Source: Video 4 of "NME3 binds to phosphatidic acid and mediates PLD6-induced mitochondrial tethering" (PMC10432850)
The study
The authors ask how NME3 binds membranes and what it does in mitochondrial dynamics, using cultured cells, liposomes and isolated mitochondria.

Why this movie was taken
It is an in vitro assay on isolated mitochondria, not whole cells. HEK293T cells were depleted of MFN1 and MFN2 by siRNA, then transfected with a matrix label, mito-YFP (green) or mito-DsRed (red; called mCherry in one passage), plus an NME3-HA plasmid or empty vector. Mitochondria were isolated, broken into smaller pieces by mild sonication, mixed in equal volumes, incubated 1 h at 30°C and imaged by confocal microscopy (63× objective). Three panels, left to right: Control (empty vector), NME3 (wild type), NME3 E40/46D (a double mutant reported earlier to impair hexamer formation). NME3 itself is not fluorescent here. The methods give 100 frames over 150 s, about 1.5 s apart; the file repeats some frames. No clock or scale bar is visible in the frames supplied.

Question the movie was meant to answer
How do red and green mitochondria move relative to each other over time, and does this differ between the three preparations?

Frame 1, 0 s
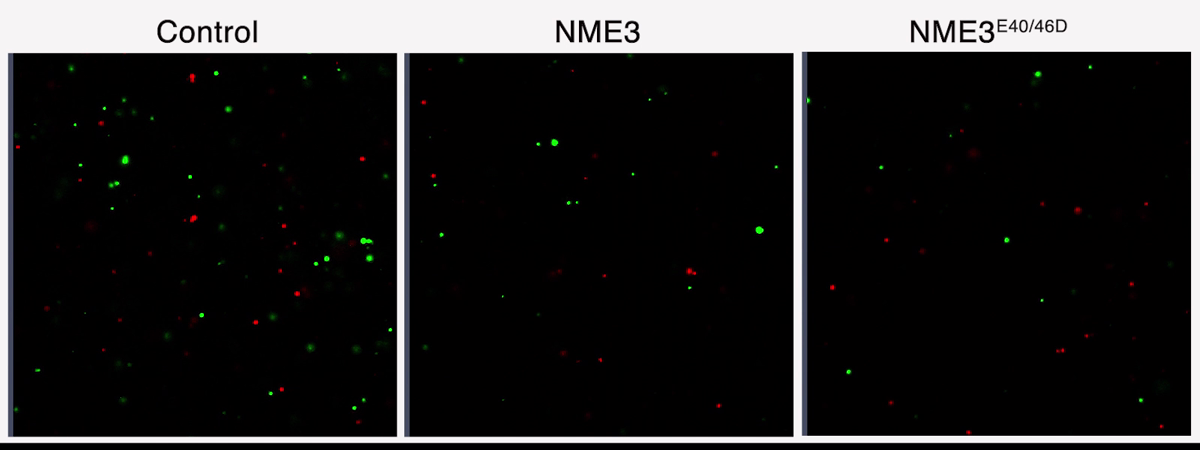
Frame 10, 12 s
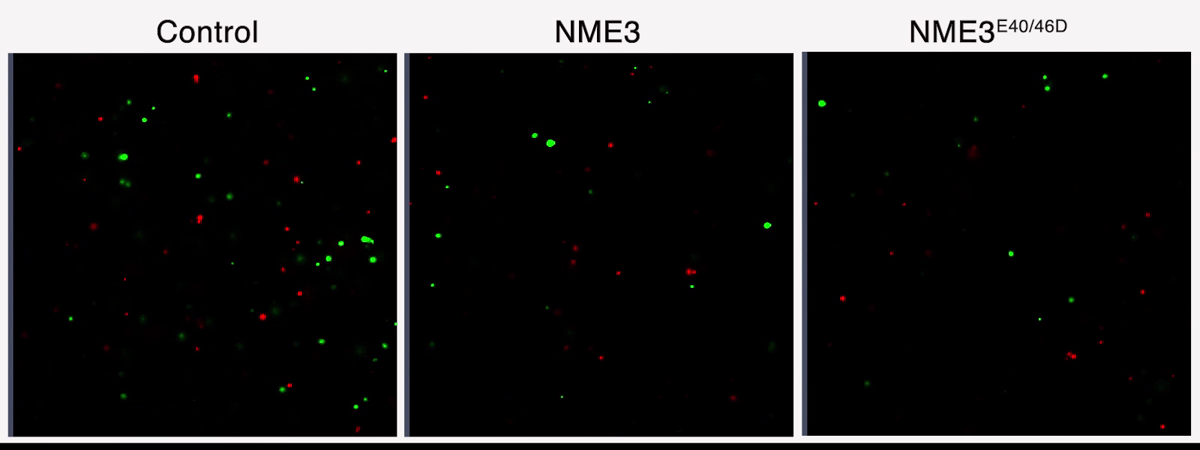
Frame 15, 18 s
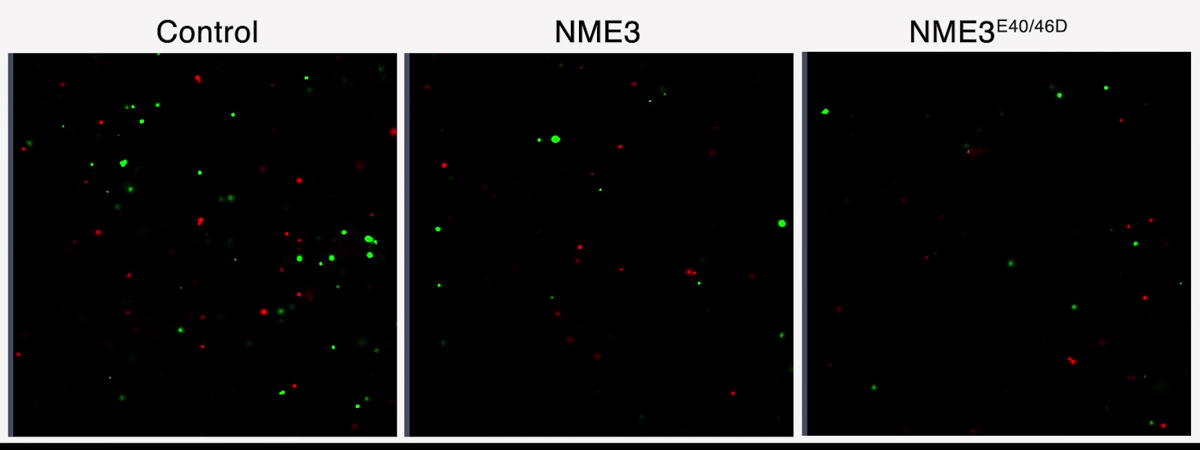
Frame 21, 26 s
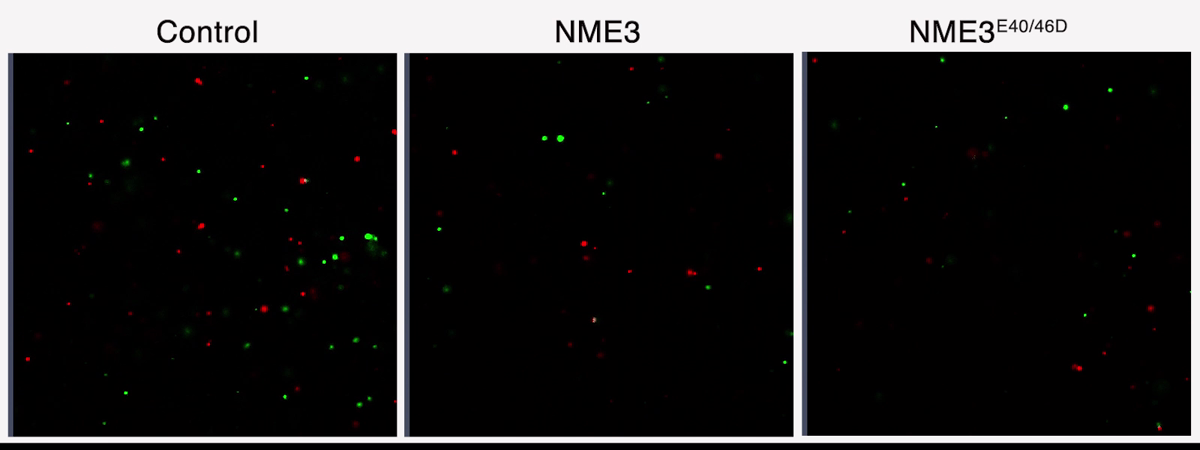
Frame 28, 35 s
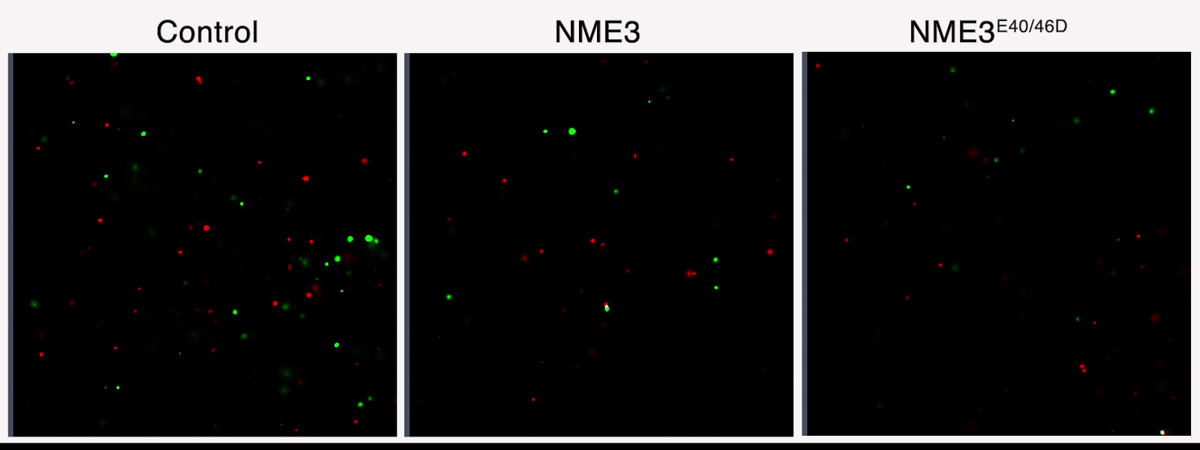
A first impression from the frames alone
A gapped same-label pair keeps nearly constant spacing for the whole movie while it moves. Seen: at every sampled time from 0 to 150 s these two fragments lie about one to one and a half fragment widths apart with a dark gap between them. By eye the spacing varies by only about a tenth. The pair shifts by more than its own spacing, mostly in the first 40 s, moves relative to the neighbouring clump, and turns only slightly. The notes do not describe it. Established: two unlinked fragments would random-walk relative to each other. Inference: something without matrix label may hold them at a set distance, such as an unlabelled mitochondrion from an untransfected cell, a matrix-free membrane neck left by incomplete sonication, or debris on the glass. If so, a visible gap does not prove absence of a link, and the control holds an association longer than the 77 s NME3 doublet.

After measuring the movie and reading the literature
Separated mitochondrial fragments move as one body
In the one control field shown, two green mitochondrial fragments with a dark gap between them, and two dimmer green neighbours, keep nearly fixed distances and turn together, as if joined by something unlabelled.

What joins these fragments cannot be tested here: the movie shows matrix labels only. What can be tested is whether they move together.

They do, in one group in the single control field. With 19 repeated frames removed, 99 remain. The two green fragments stay 12.1 px apart (SD 0.26) while travelling about 16 px and turning about 16 degrees. Their steps correlate at 0.83 and 0.74; shuffling their own steps never brought the spacing SD below 0.78. The spacing is nearly, not perfectly, fixed: frame-to-frame jitter explains under half of its variance.

Averaging the movie in the pair's moving frame reveals two dim green bodies 10 and 18 px from the larger fragment. Both follow its steps and swing round with it (angle slopes 0.86 and 0.82), although the farther one's spacing is less steady in one of two measurements (SD 0.23 or 0.71). A green haze and a defocused red body nearby do not move rigidly with the group, so I count four members, all green.

Sticking to drifting glass fits less well. Another long-lived green doublet takes an unrelated path and the group rotates. Yet the group is among the slowest objects in the panel and shares some slow drift with the large clump (0.50, 0.30), so it may rest on a surface.

The gap, about 1.4 widths of the larger fragment, is too wide for a protein tether. I infer an aggregate of unlabelled material. It may have formed before mixing, since each colour was pelleted and sonicated separately. Tightly held gapped pairs in the control were 12 of 106 same-colour and 0 of 126 red-green, or 10 of 116 and 1 of 143 with gentler bleed correction. These come from only six or seven groups, so this is a hint. A matrix-free neck is not excluded.

No difference between preparations is claimed: long, tightly held same-colour pairs were 6 of 32 in control, 0 of 9 in NME3 and 0 of 2 in the mutant (control against both, p 0.31).

The paper counts only red-green contacts, shows a different control example, and mentions no such group in the passages I read. This group would not enter its count and does not contradict it. The nearest work opened shows nanometre contacts between isolated yeast mitochondria. The observation is real but probably an ordinary preparation aggregate; an outer-membrane dye would show what fills the gap.

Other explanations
1. Separate fragments held on the glass or in a surface film that drifts (about 0.15). For: very low mobility; slow displacement partly shared with the clump (0.50, 0.30). Against: the other long-lived green doublet moved ~25 px on a different path with uncorrelated steps (0.00, 0.14) and uncorrelated 10-frame displacements (-0.09, 0.06); the group rotates by about 15 deg. A raft resting on the glass is still a raft.
2. Matrix-free membrane neck, or one mitochondrion with beaded matrix (about 0.12). For: all members are green. Against: four bodies in a plane keeping fixed angles do not suit one thin flexible thread. Not tested by any membrane label.
3. Chance or shared flow (under 0.02). Against: surrogates never below SD 0.78; an NME3-panel green pair at 19 px shows SD 1.63 and step correlation 0.09 over 99 frames.
4. Display, codec or repeat artefact (under 0.02 for the motion); black clipping could hide a faint link.
5. Direct NME3 or mitofusin protein tether (about 0.01): empty-vector control, MFN1/2 siRNA (as stated by the authors), gap too wide.

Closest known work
Nearest opened: PMC4929004 (passages). Isolated yeast mitochondria, about 25% in close contact after centrifugation and incubation in the cold; outer membranes 1-3 nm (docked) or ~6-7 nm (tethered) apart; attachment also before centrifugation. Same: isolated mitochondria stay attached. Differs: direct nanometre contacts by cryo-ET; no micrometre-scale gaps, no time-lapse of held spacing. What is left as new: only the tracked, gapped, co-rotating green group.
PMC10432850 (source, opened): red-green tethering only.
PMC9568670 (abstract opening only) and PMC7407159 (abstract only): mitofusin tethering in cells and Mfn1 vesicle adhesion; direct contact.
Ban et al. 2017 (assay protocol) was not found in searches. Clumping of crude mitochondrial pellets is general bench knowledge, not a citation; searches 17, 18, 22, 23, 29, 30 found no paper tracking it like this.

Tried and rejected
Corrected on rechecking: I had called the spacing variation mostly localisation noise; a check shows under half is. I had treated the second green doublet as equally rigid; its spacing changes slowly. The zero count of held red-green pairs depends on bleed subtraction (1 of 143 with the gentler setting).
Red member of the raft: rejected. Green haze at (9,-14): not rigid.
A check pair statistics for the NME3 and mutant panels were panel-edge artefacts, and bleed made false red-green pairs; replaced by checks.
A check red track locked onto green bleed; replaced by masked fits.
NME3 red 'static' track: jumps, unused.
NME3 versus control difference in held pairs: p 0.31, no claim. The 77 s NME3 doublet was not measured.

